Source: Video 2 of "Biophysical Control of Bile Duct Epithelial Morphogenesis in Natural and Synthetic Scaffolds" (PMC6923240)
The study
The authors embed normal rat cholangiocytes (NRC, a cell line of the epithelium lining bile ducts) in three-dimensional gels, either synthetic polyethylene glycol (PEG) or natural Matrigel. They vary gel stiffness, density of the integrin-binding RGD peptide and degradability, and study the multicellular structures that form. A cyst here means a cell layer enclosing a central lumen.

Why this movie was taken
It is part of the basic description of NRC cysts in culture. Live cysts sit inside a PEG-vinylsulfone gel of intermediate stiffness (about 2–4 kPa) with 1,200 µM RGD; no drug treatment is mentioned. It is a single transmitted-light, greyscale, widefield view with no fluorescent marker; objects outside the focal plane look blurred. The printed clock runs from 00:00 to 48:00 h over 97 frames, so about 30 min per frame. The culture age at 00:00 is not stated. A white scale bar is drawn but its length is not given.

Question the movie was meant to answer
What happens, if anything, to the size, shape and internal appearance of individual NRC cysts in this gel over two days?

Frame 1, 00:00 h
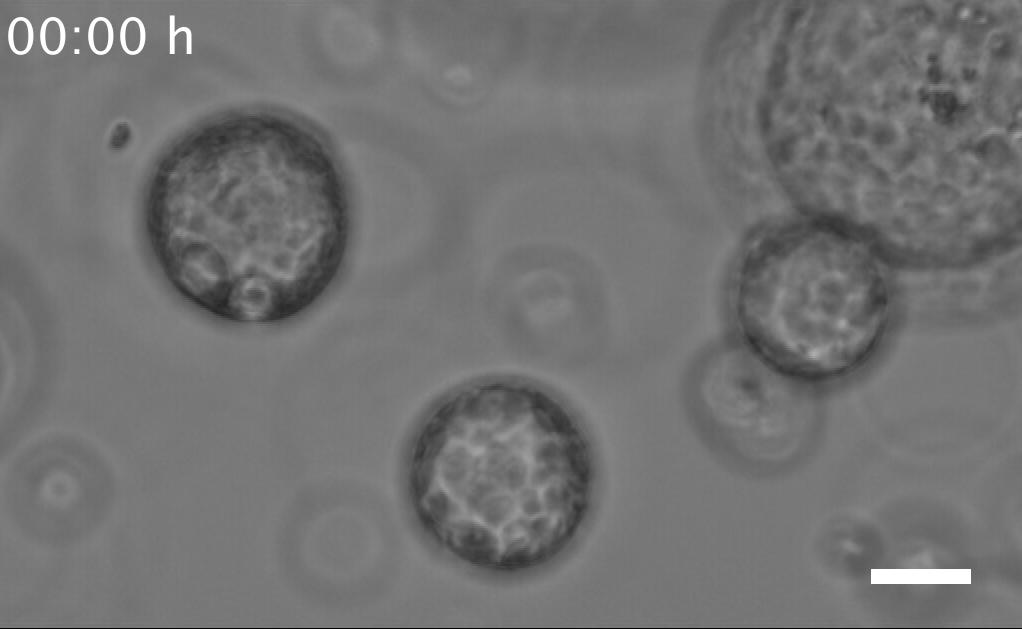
Each sphere is a colony of cholangiocytes, most likely a single epithelial sheet closed around a fluid-filled lumen. In bile duct epithelium, the basal side grips matrix through integrins, here offered RGD, while tight junctions seal the apical side facing the lumen. Cholangiocytes are known to secrete chloride and bicarbonate, and water follows osmotically. A cyst can therefore enlarge by pumping fluid, which stretches its wall, and by dividing, which adds wall, while the elastic PEG network resists. The movie asks how these balance over two days, and whether a cyst keeps its shape and intact wall.

At the start, the cysts are already organised and nearly spherical, as expected if tension and internal pressure are evenly distributed. Their smooth outlines show no cells invading the gel. A dark rim marks the wall seen edge-on, and a cobblestone of cell outlines marks the sheet seen face-on, though a clear lumen cannot be resolved in this widefield view. Sizes differ greatly: the largest cyst, abutting a small neighbour, dwarfs the others, so colonies have probably grown at different rates or from different starting clusters. It also carries dark clumps, possibly shed dead cells. Two rounded bodies sit at one cyst's wall; they could be dividing cells, dying cells or vacuoles, and later frames may distinguish these.

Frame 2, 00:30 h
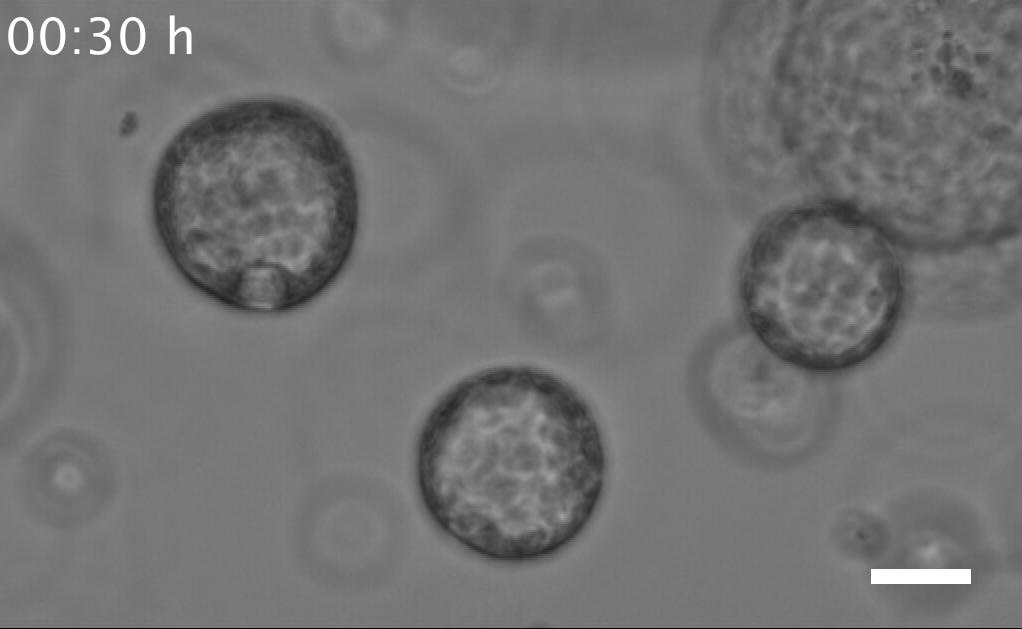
The cysts hold their size and closed, rounded shape over this half hour; they all shift together, so the gel or stage drifted and no cyst migrated. The small cyst beside the largest one looks slightly wider, but the focus sharpened across the whole field, so this is not evidence of swelling. Fluid secretion and cell division would probably need hours to enlarge a cyst measurably.

The rounded bodies persist in the wall of the third cyst, although they look different. One stays at the same site and is now broader and barrel-shaped, filling the wall's thickness between darker neighbours, while the other is reduced to a faint crescent. Because the focus changed in the same step, the simplest explanation is that the same bodies are seen in a different optical section. A cell rounding up to divide could also change this fast, since epithelial mitosis typically takes about an hour, and a dying cell or a vacuole remains possible. No daughter pair is visible, and the outer contour remains closed around the site.

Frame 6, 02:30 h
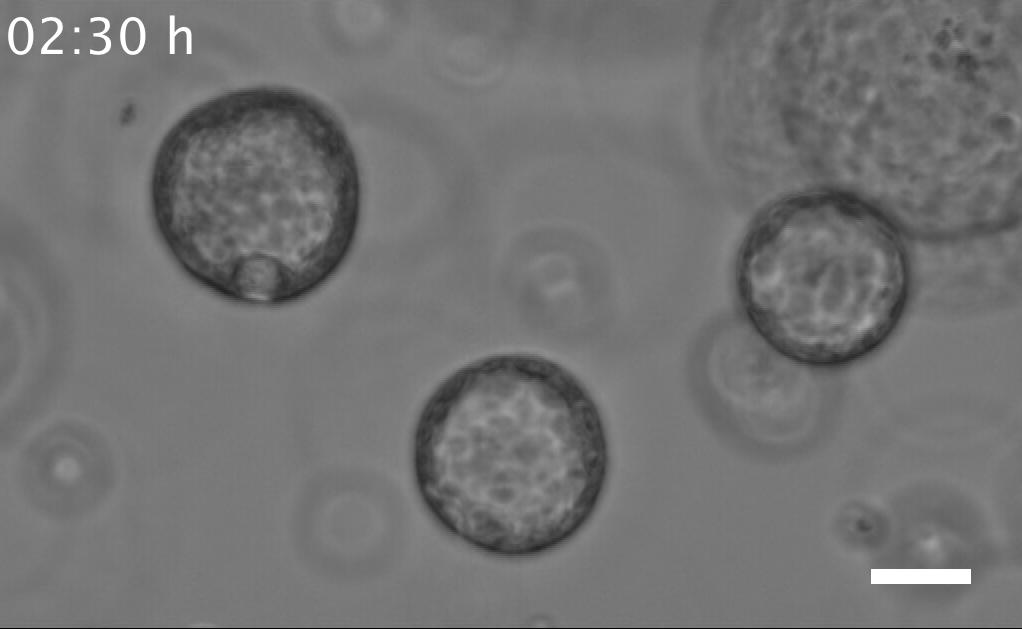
The cysts have probably begun to enlarge slowly. The small cyst beside the largest one and the separate mid-sized cyst widen by roughly 4% over these two hours, in small steps, while the cyst with the wall body gains only about 2%. If they are spheres, 4% in diameter is about 12% in volume, which fluid secretion into the lumen could supply by stretching the existing wall, without waiting for many divisions. Focus drift could account for part of this, so later frames must confirm it. All three stay closed and rounded, so the gel appears to be yielding evenly around them.

The body in the wall is still there, now rounder, with no daughter pair. Two hours or more is long for a rounded mitotic cell, which weakens my division reading; a vacuole, a trapped fluid pocket or a dying cell held in the sheet fits better. The second body reappears faintly in between, so it had probably only lost focus, not divided.

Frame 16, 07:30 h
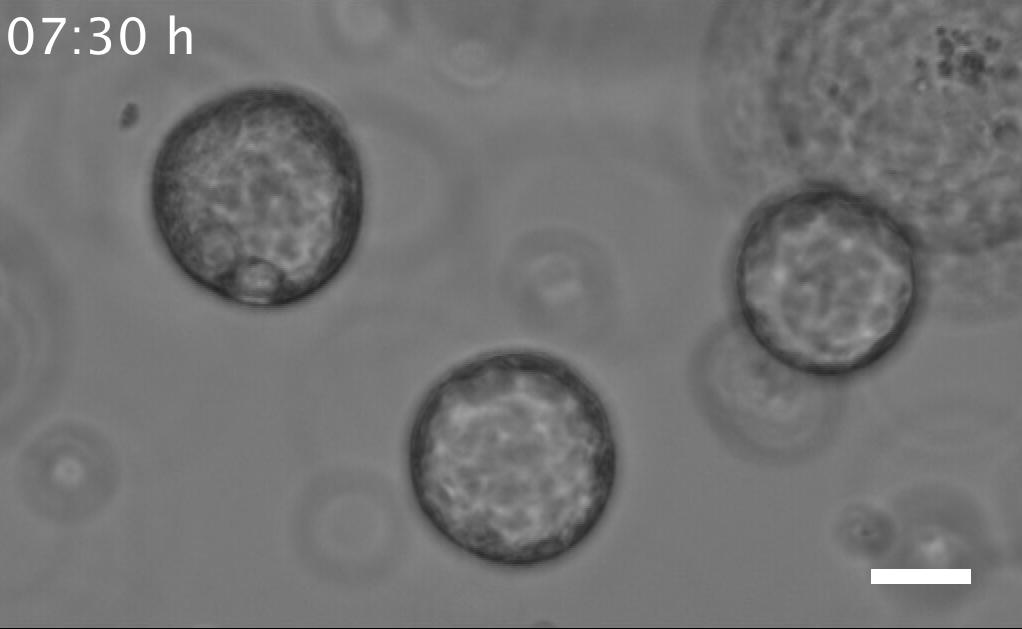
The two smaller cysts are clearly inflating, which confirms the slow growth I suspected: over five hours the separate cyst and the one beside the giant each gain roughly 7% in diameter, about 23% in volume if spherical. They widen gradually and stay round, with no burst or collapse, so the seal around the lumen probably holds while the gel gives way. Fluid secretion could drive this, but the wall needs only about 15% more area, which cells dividing about once a day could also supply; size alone cannot separate stretch from division.

The cyst with the wall body lags again, gaining about 2%. A leak, lower secretion or stiffer surroundings could explain that, though none is shown. Its body persists, now flatter, and the second rounded body is distinct again beside it. Persistence beyond seven hours makes an ordinary mitosis very unlikely; vacuoles, fluid pockets or retained dying cells remain possible.

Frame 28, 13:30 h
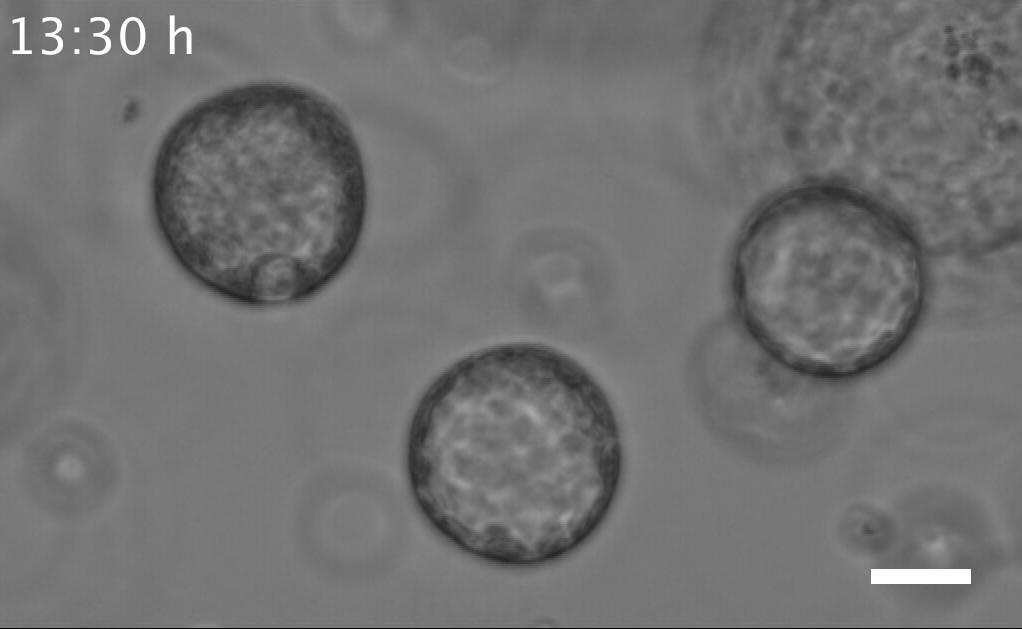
Inflation is interrupted by a small setback. The cyst beside the giant widens by about 6% until 11:30, then loses about 2.6% in diameter within half an hour, near 8% of its volume if spherical, and is enlarging again by 13:00. A loss this quick amid slow filling fits a small leak through the epithelium that soon reseals, although no opening is visible. The separate cyst gains about 3.5% until 10:00, sags by about 1.5% until noon, then also resumes; a minor leak or a short excess of reabsorption could do this. Net gains over the six hours are therefore only about 4% and 3%, against roughly 7% in the previous five. The third cyst does not shrink when its neighbour drops, so a focus change or whole-gel movement is unlikely.

The third cyst barely grows, about 1%. Its persistent body becomes rounder and slides roughly 10° along the wall, while its companion becomes faint. Other landmarks around that wall do not move with it, so cells are probably shifting locally within the sheet; I see no sign that the whole cyst turns. The body is not visibly expelled, and its identity remains open.

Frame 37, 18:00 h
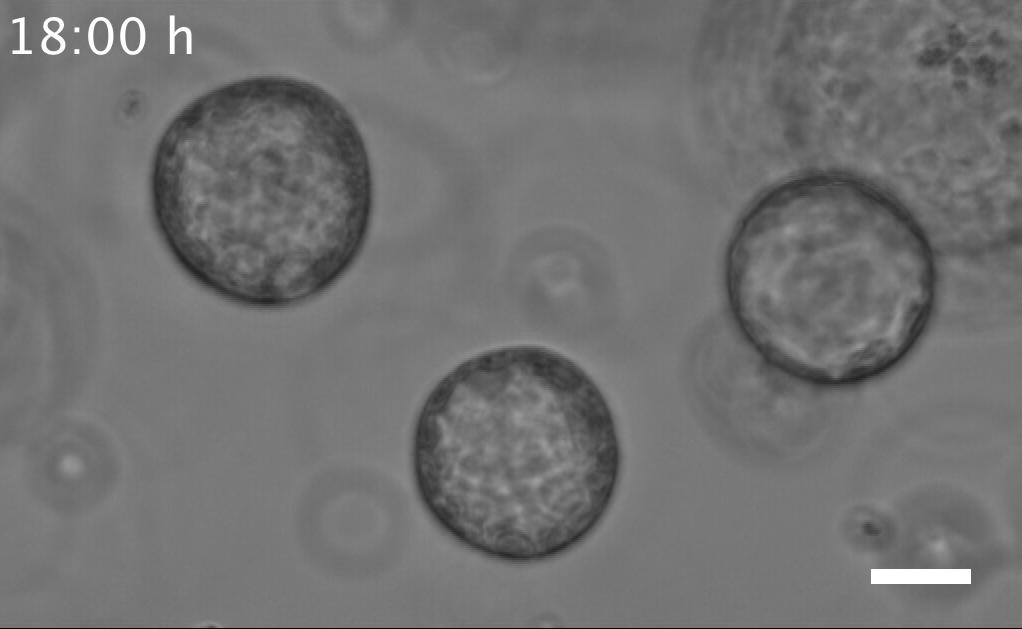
The separate cyst partly deflates, breaking its inflation. It first gains about 3.5% in diameter, peaking at 16:30, then loses roughly 7% by 18:00, near a fifth of its volume if spherical. The loss is fastest in its first half hour, and its neighbours do not shrink, so a focus or whole-gel change is unlikely. Lumen fluid has probably escaped through a leak, such as a junction opening under tension or at a dividing or dying cell, letting stretched wall and gel recoil; net reabsorption is possible but seems less likely at this speed. The dark rim broadens, as a relaxing wall would, and the outline stays round, with no gap visible.

The cyst beside the giant gains nearly 10% in diameter, about 30% in volume, and passes its size before the noon setback by 14:30, so its epithelium resealed. The third cyst gains about 3%. Its wall body dims after 15:00 but can be followed as it slides further along the wall; the two faint rounded profiles at 18:00 are therefore probably the original body and its companion.

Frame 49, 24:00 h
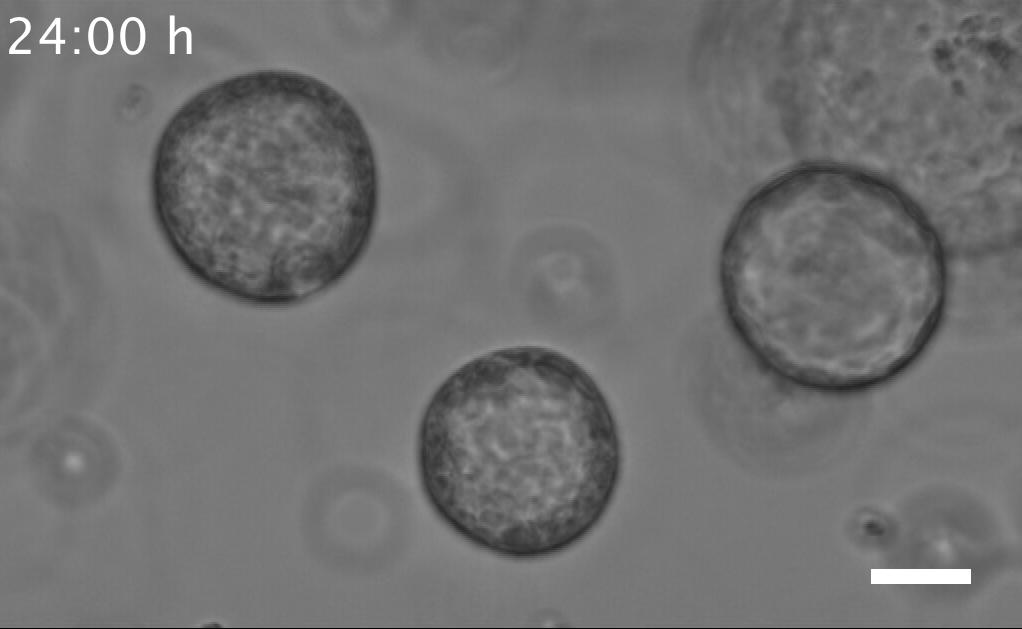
The separate cyst finishes deflating and then refills, so its wall survived the fluid loss. It loses another 7–8% in diameter by 21:00, ever more slowly, then regains about 6% by 24:00, roughly a fifth in volume. Regaining that in three hours probably means renewed net secretion re-stretching existing wall; ordinary division would add area more slowly. Its dark rim broadens as it shrinks and narrows somewhat as it refills, as expected of an epithelium relaxing and stretching, though focus can affect rim width.

The whole loss lasts from about 16:30 to 21:00. A persistent small leak whose outflow dwindles as pressure falls, and which then reseals, would decline in this way; a temporary excess of reabsorption is also possible.

The cyst beside the giant never dips, widening steadily by about 8%, so the deflation was local rather than a response of the whole gel. The third cyst gains only about 2%, with a rounded profile still near its wall site.

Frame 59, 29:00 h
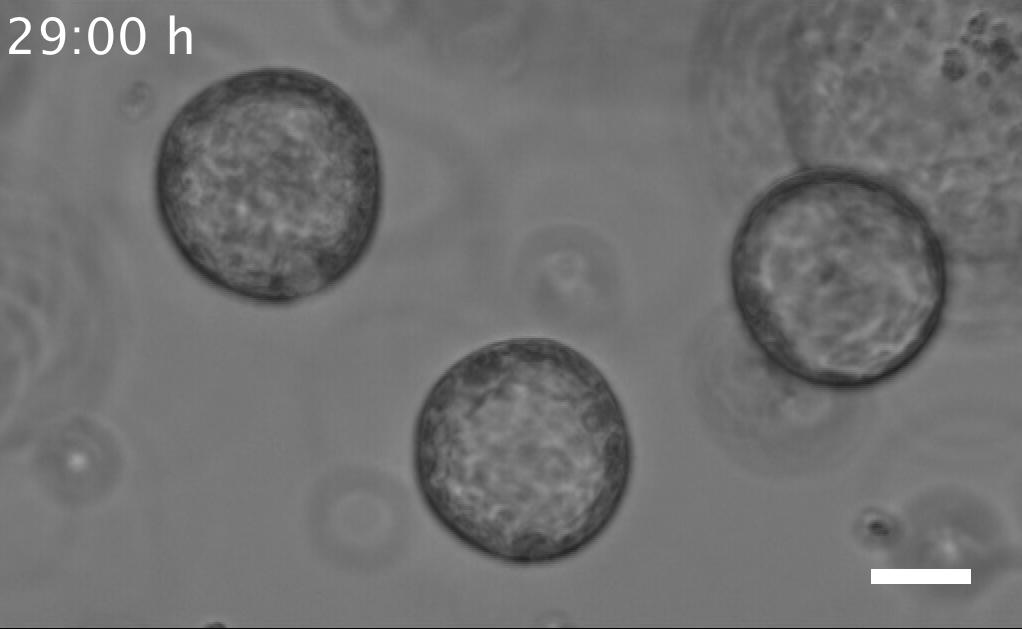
The cyst beside the giant abruptly loses fluid again, far more than in its small setback at noon on the first day. It widens by nearly 5% until 28:30, then loses almost 9% in diameter by the next frame at 29:00, nearly a quarter of its volume if spherical. A loss within half an hour after sixteen hours of filling fits a pressure-driven leak through a brief opening in the epithelium, which probably lets stretched wall and gel recoil; reabsorption is much less likely. In pancreas and cholangiocarcinoma organoids, such sudden collapses are known and are explained by rupture when luminal pressure outpaces added wall [PMC7903752]. The cyst's wall looks thicker and darker on the side away from the giant, as if cells there had relaxed into a taller shape, but no gap is visible, and nothing shows that this is where it leaked.

The separate cyst meanwhile gains about 8% in diameter, around a quarter in volume, and nearly regains its earlier peak, so its seal and net secretion have recovered. Because the two cysts deflate hours apart, each probably fails locally. The third cyst gains only about 1%, with a faint profile remaining near its wall site.

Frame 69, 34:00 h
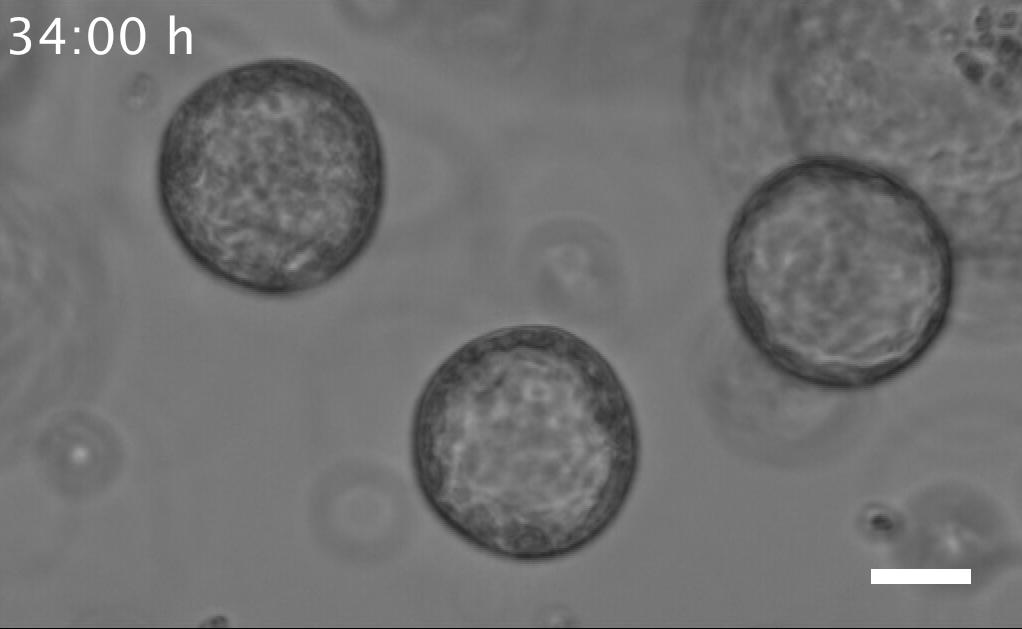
The cyst beside the giant reseals and refills, so its sudden fluid loss did no lasting harm. It shrinks slightly further until 29:30, then widens steadily, ending roughly 5–6% above its 29:00 diameter, or about a sixth in volume if spherical. It recovers more than half of what it lost, but over some five hours, about ten times as long as the loss itself. That asymmetry, fast escape and slow recovery, supports a leak through a brief opening followed by net secretion pumping the lumen full again. The wall stays fairly broad and dark, so any re-stretching is not yet obvious as thinning.

The separate cyst gains about 4% and passes its pre-deflation peak at about 31:00. A cycle of leak and repair therefore seems to interrupt growth without preventing it; cells added meanwhile may let the wall hold more, though I cannot count divisions.

The third cyst is essentially static. Near its wall site the pale profile is now a narrow bright streak, perhaps a flattened body or one at another focus.

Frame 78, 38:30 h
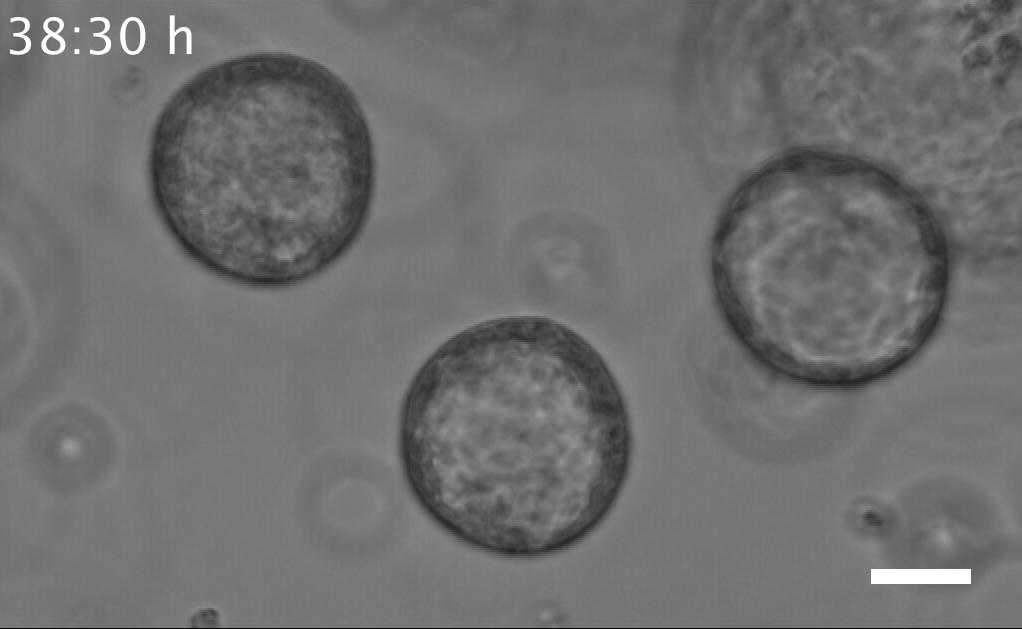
The cyst beside the giant nearly completes its recovery: it widens by another 3% in diameter, about 9% in volume if spherical, bringing it to within about 1% of its size before the leak. Gradual filling over nearly ten hours, after a loss that took no more than half an hour, suggests that net secretion again exceeds leakage and the junctions are holding.

The separate cyst slows, gaining only about 2%. Its wall still looks broad although the cyst is now above its earlier peak size; new cells may therefore be sharing the load, though focus also affects rim width. A dark oval profile sits within this wall from the start of the interval, is most distinct around 36:00 and is faint but still present at 38:30. It is probably a cell or group of cells seen edge-on, and its lasting hours without visible daughters argues against an ordinary mitosis.

The third cyst does not grow; it may even shrink by about 1%, near measurement error, and its bright streak changes to a compact patch at the same wall site. No cyst leaks abruptly in this interval.

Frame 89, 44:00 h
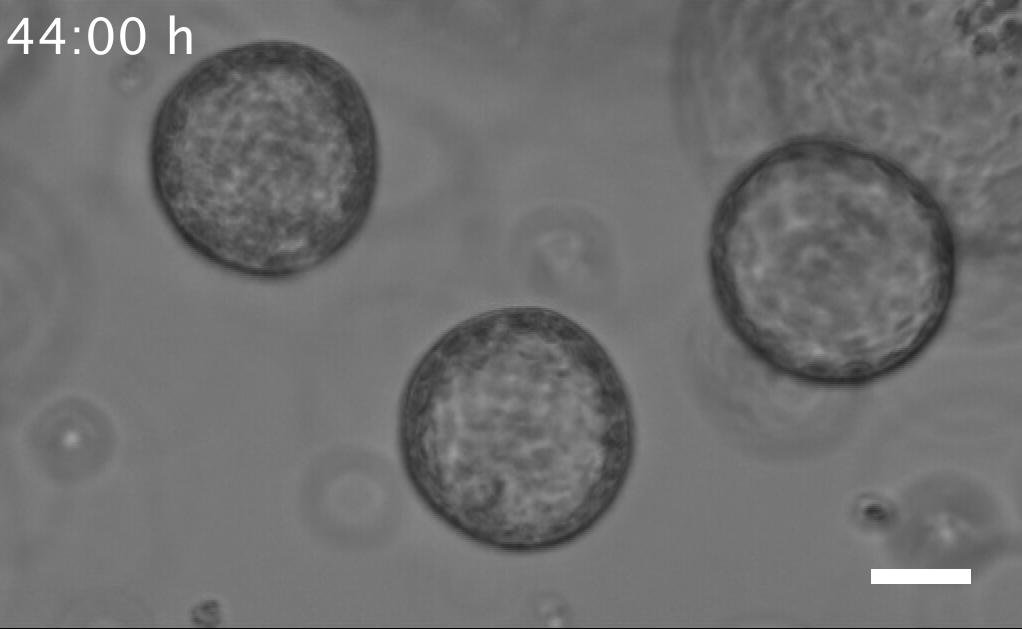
The cyst beside the giant keeps filling and passes its pre-leak peak by about 40:30, gaining about 4% in diameter, or an eighth in volume if spherical. It grows in small steps without an abrupt drop, so net secretion still outpaces leakage. Its dark rim does not thin as it widens, so added cells may be enlarging the sheet rather than stretch alone, though focus also affects rim width. By 43:00–44:00 cells on the side away from the giant show as low, separate mounds along the inner face of the wall, possibly where each cell bulges around its nucleus.

The separate cyst gains only about 2%, and its wall stays broad. A dark, curved profile appears over its lower wall by 43:00 and is sharper at 44:00. It could be a rounding cell, a dying cell or a small infolding; no daughters or expelled debris are visible.

The third cyst resumes slow growth, gaining about 2%. The bright patch at its wall site dims and brightens between frames but persists, and by 43:30–44:00 it is again a clear streak, so whatever refracts light there has not been expelled. All three remain closed, with no abrupt leak.

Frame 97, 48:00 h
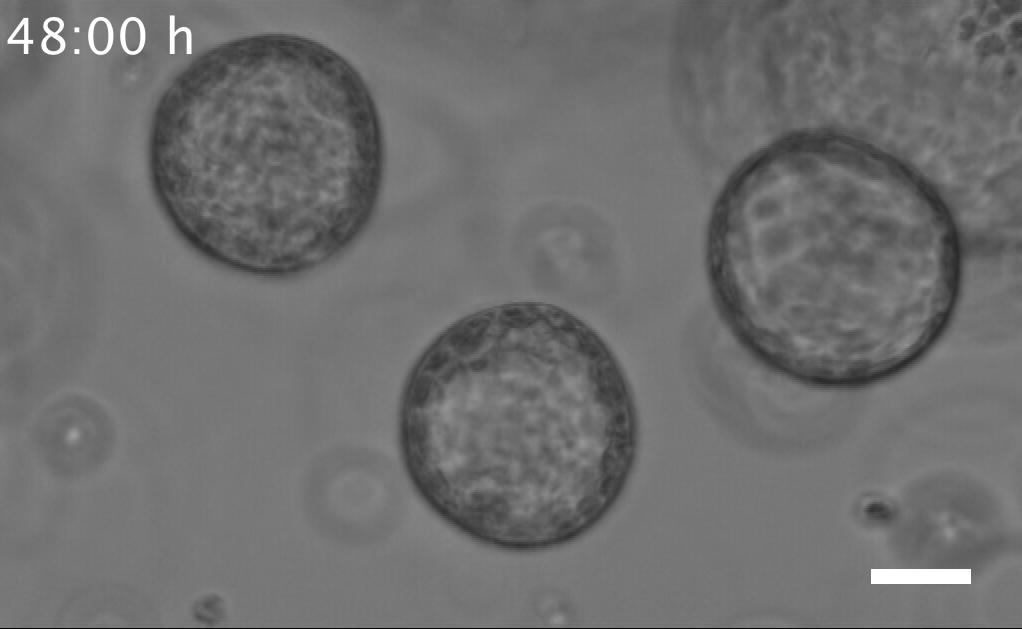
The cyst beside the giant is still filling at the end, gaining another 3–4% in diameter, about a tenth in volume if spherical, with no new leak. From about 45:30 its face-on wall shows broad polygonal cells with dark centres, coarser than the cobblestone of the other two cysts. Cells spread by lumen pressure would look like this, though focus affects their clarity. Its outline is slightly flattened toward the giant, which probably resists expansion there.

The separate cyst gains only about 1%. Its upper wall now resolves into plump cells bulging inward, suggesting less stretch. The dark curved profile weakens without visible expulsion. The third cyst gains roughly 2%; the bright streak in its wall dims but is still faintly present.

Over two days diameters grew by roughly 55–60%, over a quarter and about 15%, respectively. The giant's visible margin also moved outward relative to objects in the gel, so it probably grew too. Each of the three focused cysts stays closed and rounded with no invasion, but its growth is individual: net secretion, probably with added cells, enlarges it, while probable leaks cause reversible setbacks in two.

